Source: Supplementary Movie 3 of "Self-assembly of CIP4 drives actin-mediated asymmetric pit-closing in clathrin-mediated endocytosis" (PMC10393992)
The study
The authors use high-speed atomic force microscopy (HS-AFM), in which a fine tip scans the surface of a living cell and records its height, to follow the plasma membrane at clathrin-coated pits in Cos7 cells (monkey kidney, fibroblast-like). They also test which proteins affect what the membrane does there.

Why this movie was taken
It is part of the basic description of pits, one of three example movies of Cos7 cells; the caption mentions no drug, knockdown or added protein. One panel shows a 1.0 × 1.0 µm area of membrane. There is no fluorescent marker: colour is height only, from black (40 nm, low) through red-brown and orange to white (above 120 nm, high), as on the colour bar at right. A clathrin-coated pit is a near-circular depression, so it looks darker than its surroundings. Images were taken every 2 s; the printed clock runs from 0 to 40 s. HS-AFM was done at 28 °C.

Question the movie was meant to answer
How do the shape and height of the membrane at and around a single clathrin-coated pit change over time?

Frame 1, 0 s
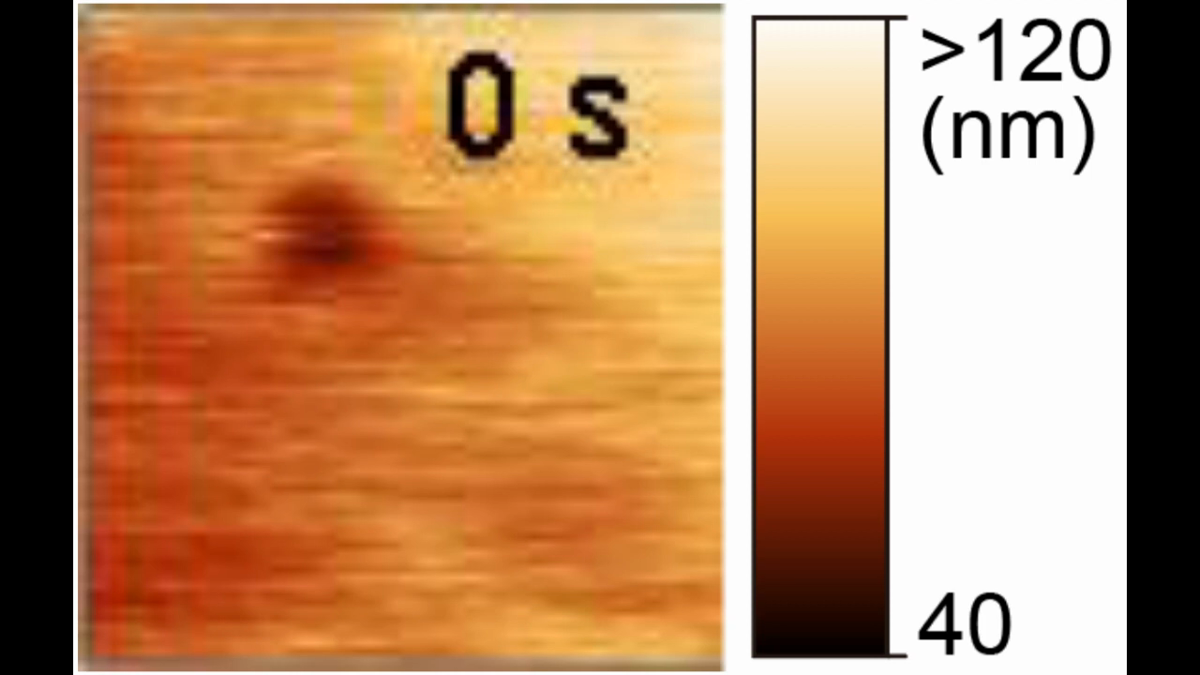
The cell is internalising a small patch of its dorsal plasma membrane, and at clock 0 the pit is already open: a single near-circular depression, just under 200 nm across at its outer rim, with a floor that reads roughly 25 nm below the surrounding membrane. In clathrin-mediated endocytosis generally, AP2 and other adaptors gather cargo receptors and PI(4,5)P2 on the inner leaflet, and clathrin triskelia assemble over them into a curved lattice. BAR-domain proteins help shape the bud and its neck, Arp2/3-driven actin can push against membrane tension, and dynamin cuts the vesicle free. In other HS-AFM work on Cos7 cells, clathrin-coated pits lasted 40–330 s and were 150–400 nm wide, against 80–120 nm for caveolae [PMC5953504]; a 40 s record could catch a late stage but probably not a whole life cycle.

None of these proteins is labelled here. The tip feels only the outer face, so it reports the mouth of the pit and can miss a wider bud beneath, making the measured depth a minimum. The surrounding membrane slopes gently upward away from the pit on one side, and no distinct swelling rises at the rim. The pit's stage cannot be told from one image; what matters next is whether its mouth widens, narrows or is covered, and whether the neighbouring membrane moves with it.

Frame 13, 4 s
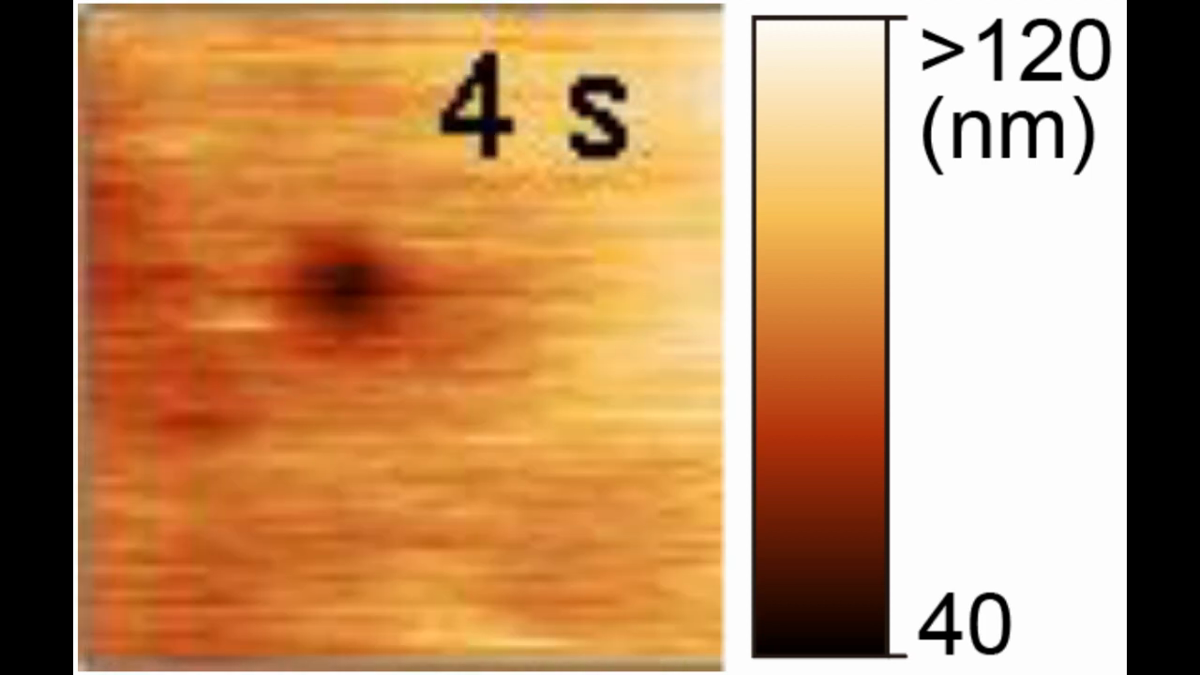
The pit has become deeper, as expected if its coat is still bending membrane inward. Within 2 s its floor dropped by roughly 10 nm on the height scale, and it remains lower at 4 s than at the start while the nearby membrane did not sink with it. Most of that change came in the first 2 s; the slightly narrower deep core at 4 s is too small a difference to call closure. The overall mouth remains about 200 nm across.

Underneath, the clathrin lattice is probably gaining curvature, perhaps helped by BAR proteins or actin, though none is visible. Alternatively, the tip may simply be reaching farther into an unchanged pit, so this is only a tentative sign of maturation.

The pit has shifted by nearly 100 nm, but the higher membrane beside it shifted in the same direction, so sample drift or movement of the whole cell surface is likelier than a pit migrating through the membrane. The rim still shows no sustained swelling.

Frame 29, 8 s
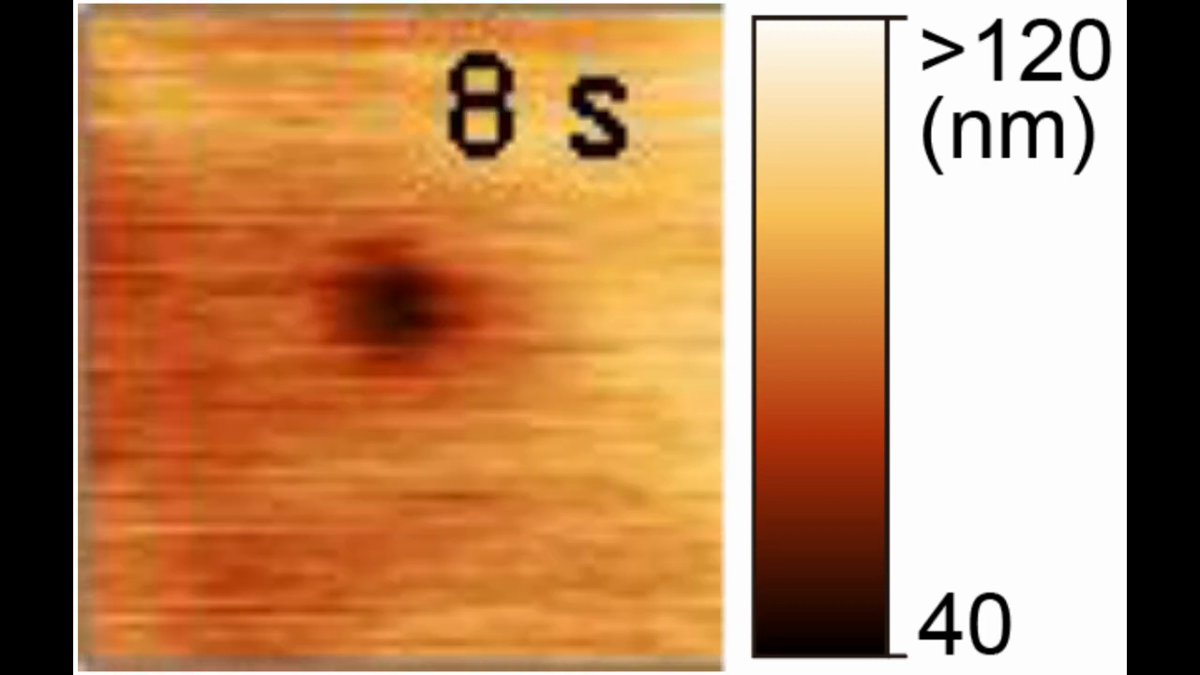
The pit stays deep and open, and its deep floor broadens rather than narrowing. The floor remains near the low end of the height scale, so the earlier deepening has persisted, though a tip reaching farther in still isn't ruled out. By 8 s the deepest region is a few tens of nanometres wider than at 4 s, and the mouth is perhaps slightly wider, at just over 200 nm.

The coat may be adding clathrin and adaptors at its edge, drawing more membrane into the bud. A looser opening that gives the tip better access would look similar, and the widening is only modestly above scan-line noise. Either way, the mouth shows no sign of the constriction that usually precedes dynamin-mediated scission.

The pit shifts about another 80 nm, but its path turns well away from the earlier heading. The rising slope beside it seems to shift part of the way too, which is compatible with drift or whole-surface movement without excluding some sideways movement of the pit within the membrane. The neighbouring membrane forms no swelling over the rim, so closure has not visibly begun.

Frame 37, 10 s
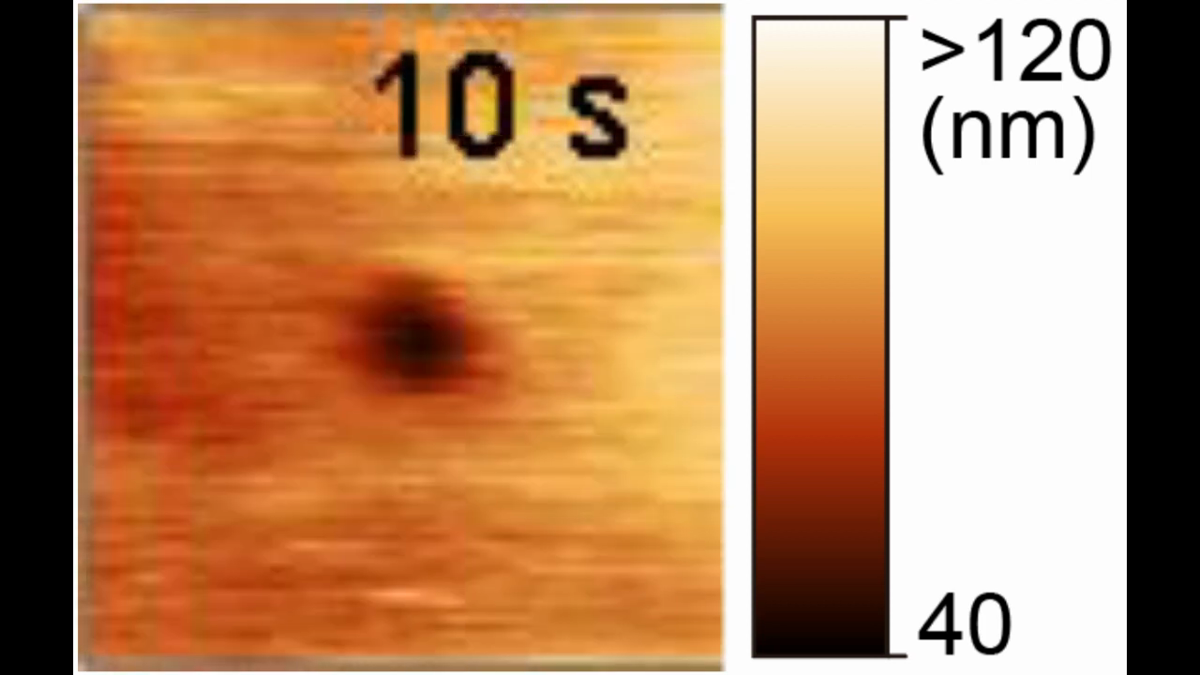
The pit holds its shape over these 2 s and does not begin to close. Its floor stays near the bottom of the height scale, only about 2 nm lower; it reads a few nanometres deeper against its surroundings, mostly because nearby membrane reads higher. Both the mouth and the deep core match their 8 s widths within scan-line noise. The broader floor has therefore lasted into a second image but has not clearly kept growing, so it is still only weak evidence for a coat adding clathrin and adaptors at its edge.

A steady opening fits a coated pit whose lattice is holding the membrane curved. The bud could still be rounding up below the mouth, where the tip cannot follow it. The surrounding membrane raises no swelling at the rim, so nothing suggests that actin is pushing membrane over the pit or that the neck is constricting.

The pit moves nearly another 60 nm without distorting, while the surrounding slope shows at most a small shift. Drift may explain part of this, but coated pits also move sideways within the membrane in other HS-AFM work [PMC5953504], and the smooth surroundings cannot separate the two.

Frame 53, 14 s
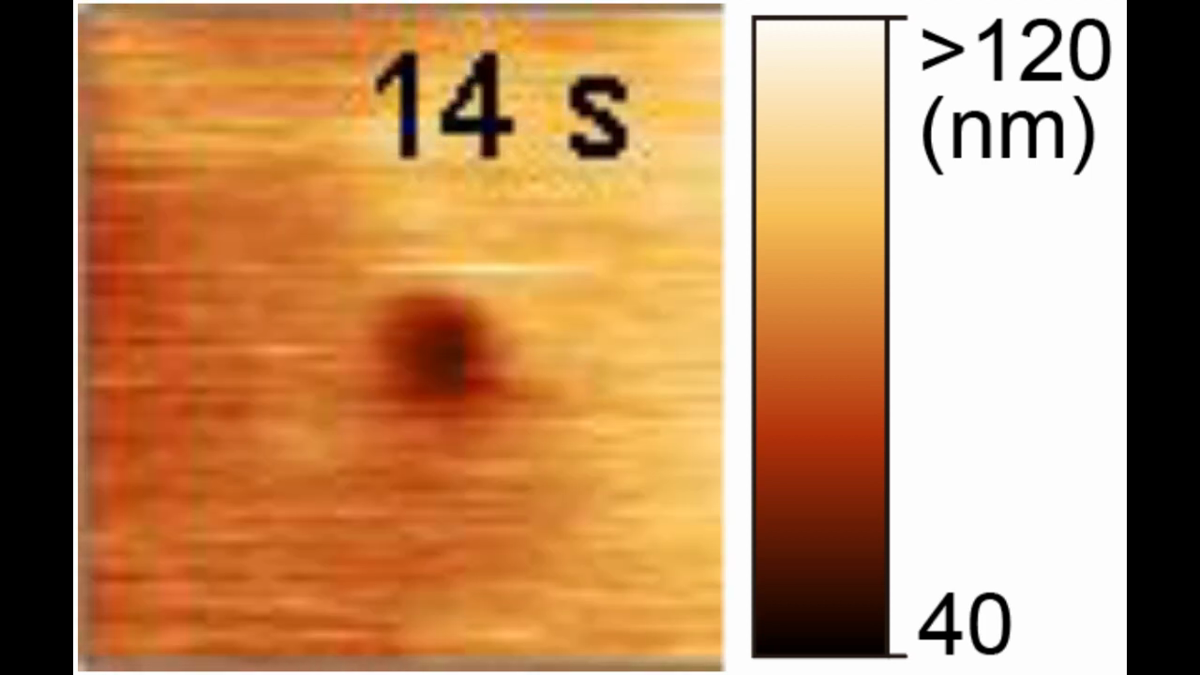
The pit stays open and reads slightly shallower, with no sign that it is closing. Its floor rises by about 7 nm, first by 12 s and more over the next 2 s, but nearby membrane also reads about 3 nm higher. The depth against its surroundings therefore falls only from about 36 to 32 nm, little more than scan noise and still deeper than at the start. The mouth stays open at about 200 nm, and its width at half depth does not change.

A bud whose neck is beginning to narrow could keep the tip from its base, so the pit would read shallower even while the coat rounds up underneath. Alternatively, the coated membrane may be relaxing slightly, or the tip may be following the floor less faithfully. The nearly unchanged mouth gives little support for constriction. A thin high streak beside the rim spans about one scan line, so it is not evidence of an actin-driven swelling. The pit's travel across the scanned area continues, but more slowly.

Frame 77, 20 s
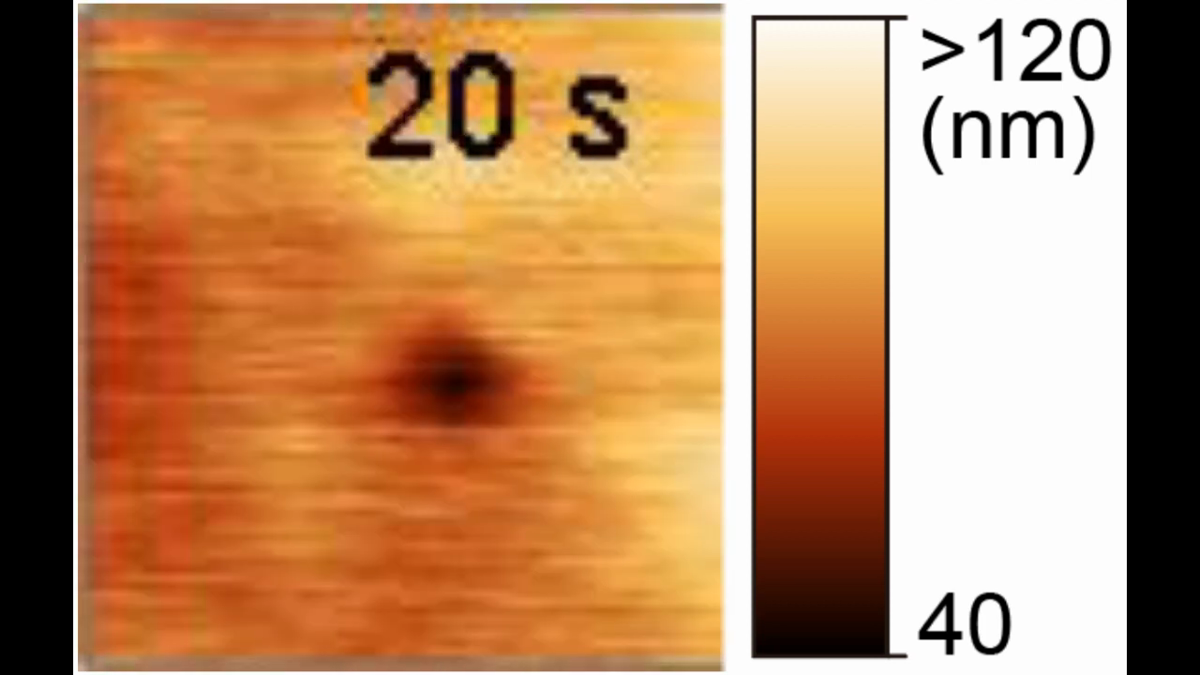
The pit stays open and keeps its depth, so the slight shallowing at 14 s was not the start of closure. Its floor is about 5 nm lower again by 16 s, reads shallower in a disturbed scan at 18 s, and is back near the bottom of the height scale at 20 s, about 35 nm below its surroundings. Such reversals suggest the floor, or the tip's access to it, fluctuates by several nanometres from scan to scan.

The lowering is confined to the centre: the floor a few tens of nanometres out and the outer mouth, about 200 nm wide, hardly change, so the profile at 20 s is slightly more tapered than at 14 s. The coat may be curving more tightly, with the tip reaching its base only at the centre, but a 4–5 nm difference is small and changing tip contact could give the same taper.

At 18 s a high patch touches the rim, but it coincides with a height step across the whole scan and is gone by 20 s, so a tip disturbance is likelier than actin-driven swelling.

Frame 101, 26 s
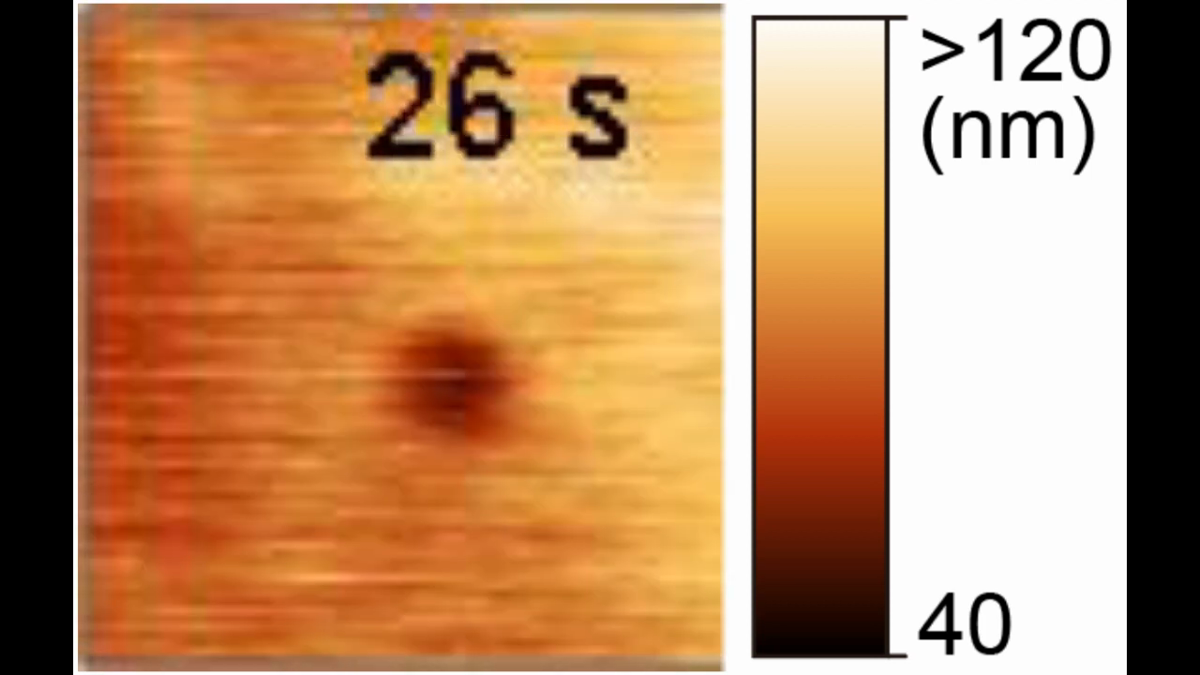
The pit becomes somewhat shallower while its mouth stays open, so the cell has not visibly begun to seal it. Measured against the surrounding membrane, the depth holds at about 35–36 nm through 22 s, then falls to about 31 nm at 24 s and just under 30 nm at 26 s. This 6–7 nm change is within the range of the earlier reversible swings, so it is not yet a clear step toward closure. The mouth remains just under 200 nm across, and the adjoining membrane forms no lasting swelling.

The slightly tapered floor of 20 s has given way to a flatter, more even one, which weakens the suggestion that the coat was curving more tightly. The coated membrane may be relaxing slightly, or a neck narrowing below the rim may be keeping the tip from the base; poorer tip tracking remains possible, and a scan-line streak crosses the floor at 26 s. The pit now barely shifts, so drift explains little of this change.

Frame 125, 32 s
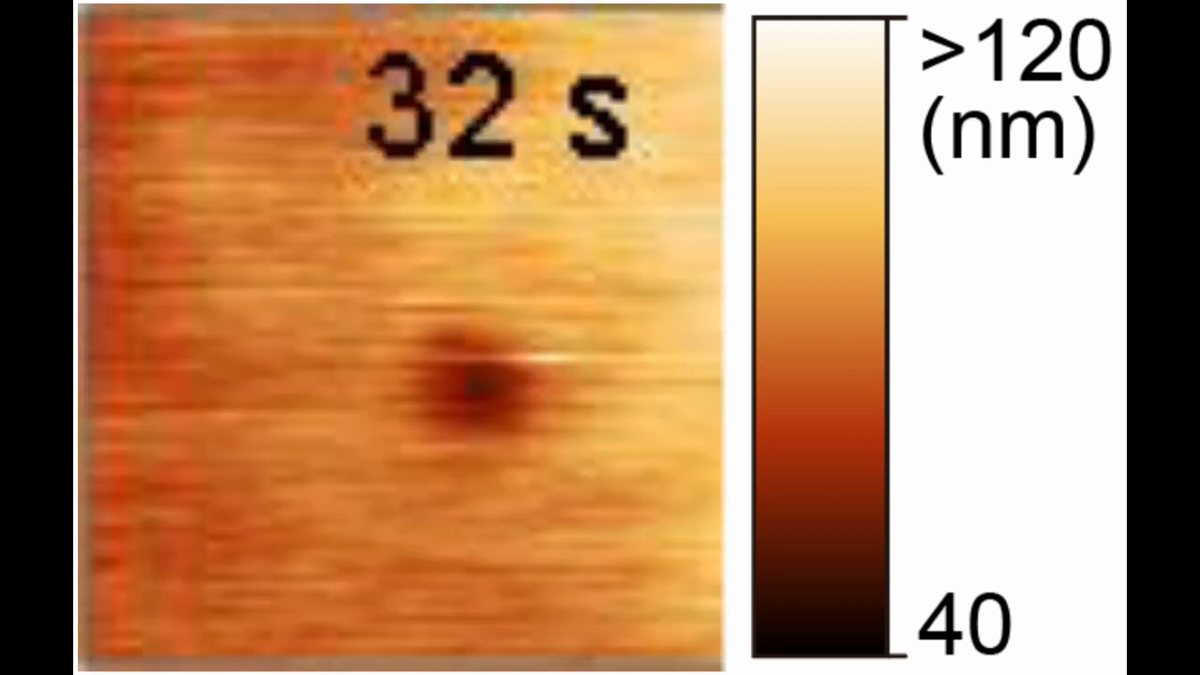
The pit stays open at the same depth as at 26 s, still about 28–31 nm below its surroundings, with no visible sealing. The floor dips a little at 28 s, is a few nanometres higher at 30 s, and by 32 s its lowest part is a small central spot. These changes resemble the earlier reversible ones and give no trend, so the shallowing seen up to 26 s has not continued. The mouth looks a little smaller at 32 s, but it was close to 200 nm at 30 s and a scan-line streak crosses its edge, so one image cannot establish narrowing.

A coat holding a steady curvature would give this picture. If the smaller opening persists, the neck may be starting to constrict ahead of dynamin-mediated cutting; for now, uneven tip tracking explains it as well. The streak is too thin to be an actin-driven swelling, and no other membrane rises at the rim. The pit moves about 30 nm, too little to separate drift from movement within the membrane.

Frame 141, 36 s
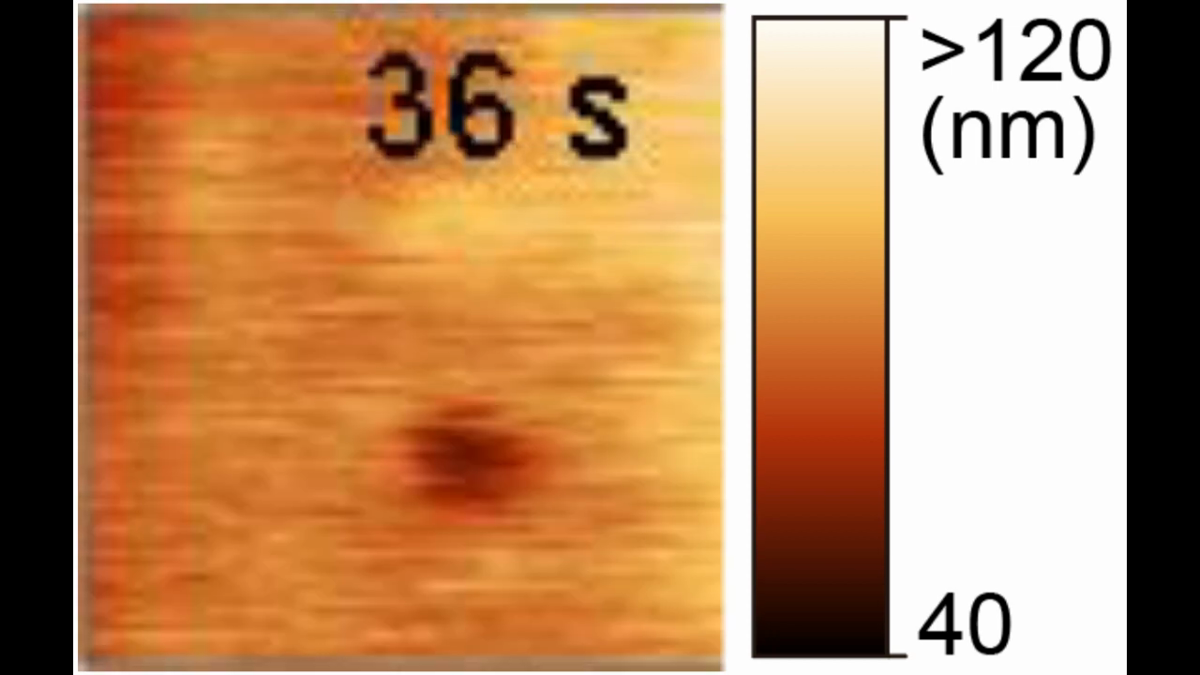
The pit is still open but reads somewhat smaller, so this may be a first, modest step toward closing. Its depth against the surroundings is about 31–32 nm at 32 and 34 s and falls to about 25 nm at 36 s, while the opening measured 15 nm below the surrounding membrane narrows from about 155 to 140 nm. The width at half depth hardly changes, about 150–155 nm, so the change is more a loss of depth than a pinched mouth. A coat that is flattening slightly, a neck narrowing below the rim, or poorer tip access could each do this, and the pit looked just as small at 0 s.

The oval outline at 36 s is not a new shape: the pit was stretched along the tip's fast scan axis just as much at 2–6 s and 20 s. No swelling rises beside the rim, so actin-driven covering is not evident.

The pit moves about 110 nm, nearly all of it after 34 s, yet the higher membrane nearby stays in place to within about 20 nm. Simple drift is therefore unlikely. The coated patch was probably carried sideways within the membrane, perhaps by the cortex beneath; coated pits do move laterally in other HS-AFM work [PMC5953504].

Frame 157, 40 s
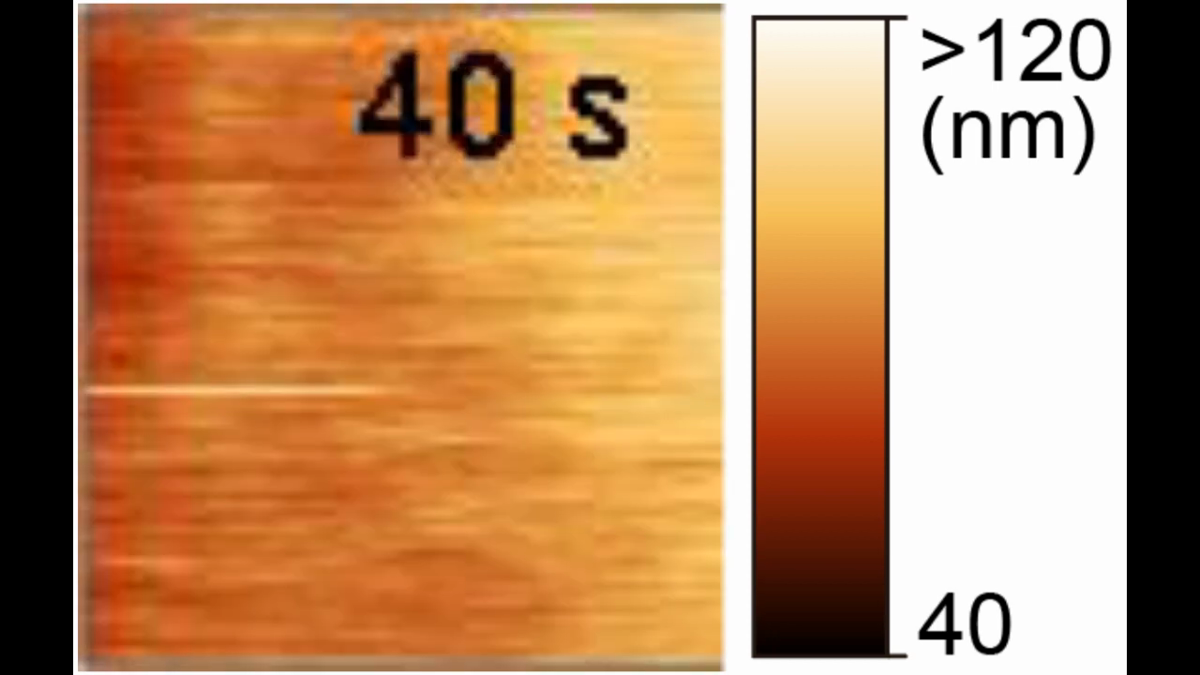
The cell has lost the pit's opening, probably by sealing its mouth: a depression still about 25 nm deep at 36 s is gone by 38 s, and level membrane, with no remnant above the scan noise, lies there at 38 and 40 s. Drift out of view is unlikely, because the pit lay about 300 nm inside the scanned area, its largest step in any 2 s was under 100 nm, and the higher membrane patch nearby is still within a few tens of nanometres of its place at 38 s.

The last step was abrupt, preceded only by a modest shrinkage up to 36 s. In other HS-AFM work on Cos7 cells, many pits also vanished suddenly, some within about 3 s, whereas more than half were capped by an actin-dependent swelling and about a fifth first shrank to a small aperture of about 120 nm [PMC5953504]. Neither is seen here. In the paper's example of one-sided closure, the swelling stands up to about 45 nm high and lasts over 20 s, so a swelling like that would not have been missed; a smaller or briefer one could be. This does not exclude actin, because pits where cortical actin was already dense closed without swelling in that work.

The neck may have pinched shut between scans, perhaps with dynamin acting beneath, but the tip cannot tell whether a vesicle was released or the coat collapsed flat. Pits that reopened elsewhere did so after 10–70 s [PMC5953504], so two closed images cannot show that this closure is permanent.

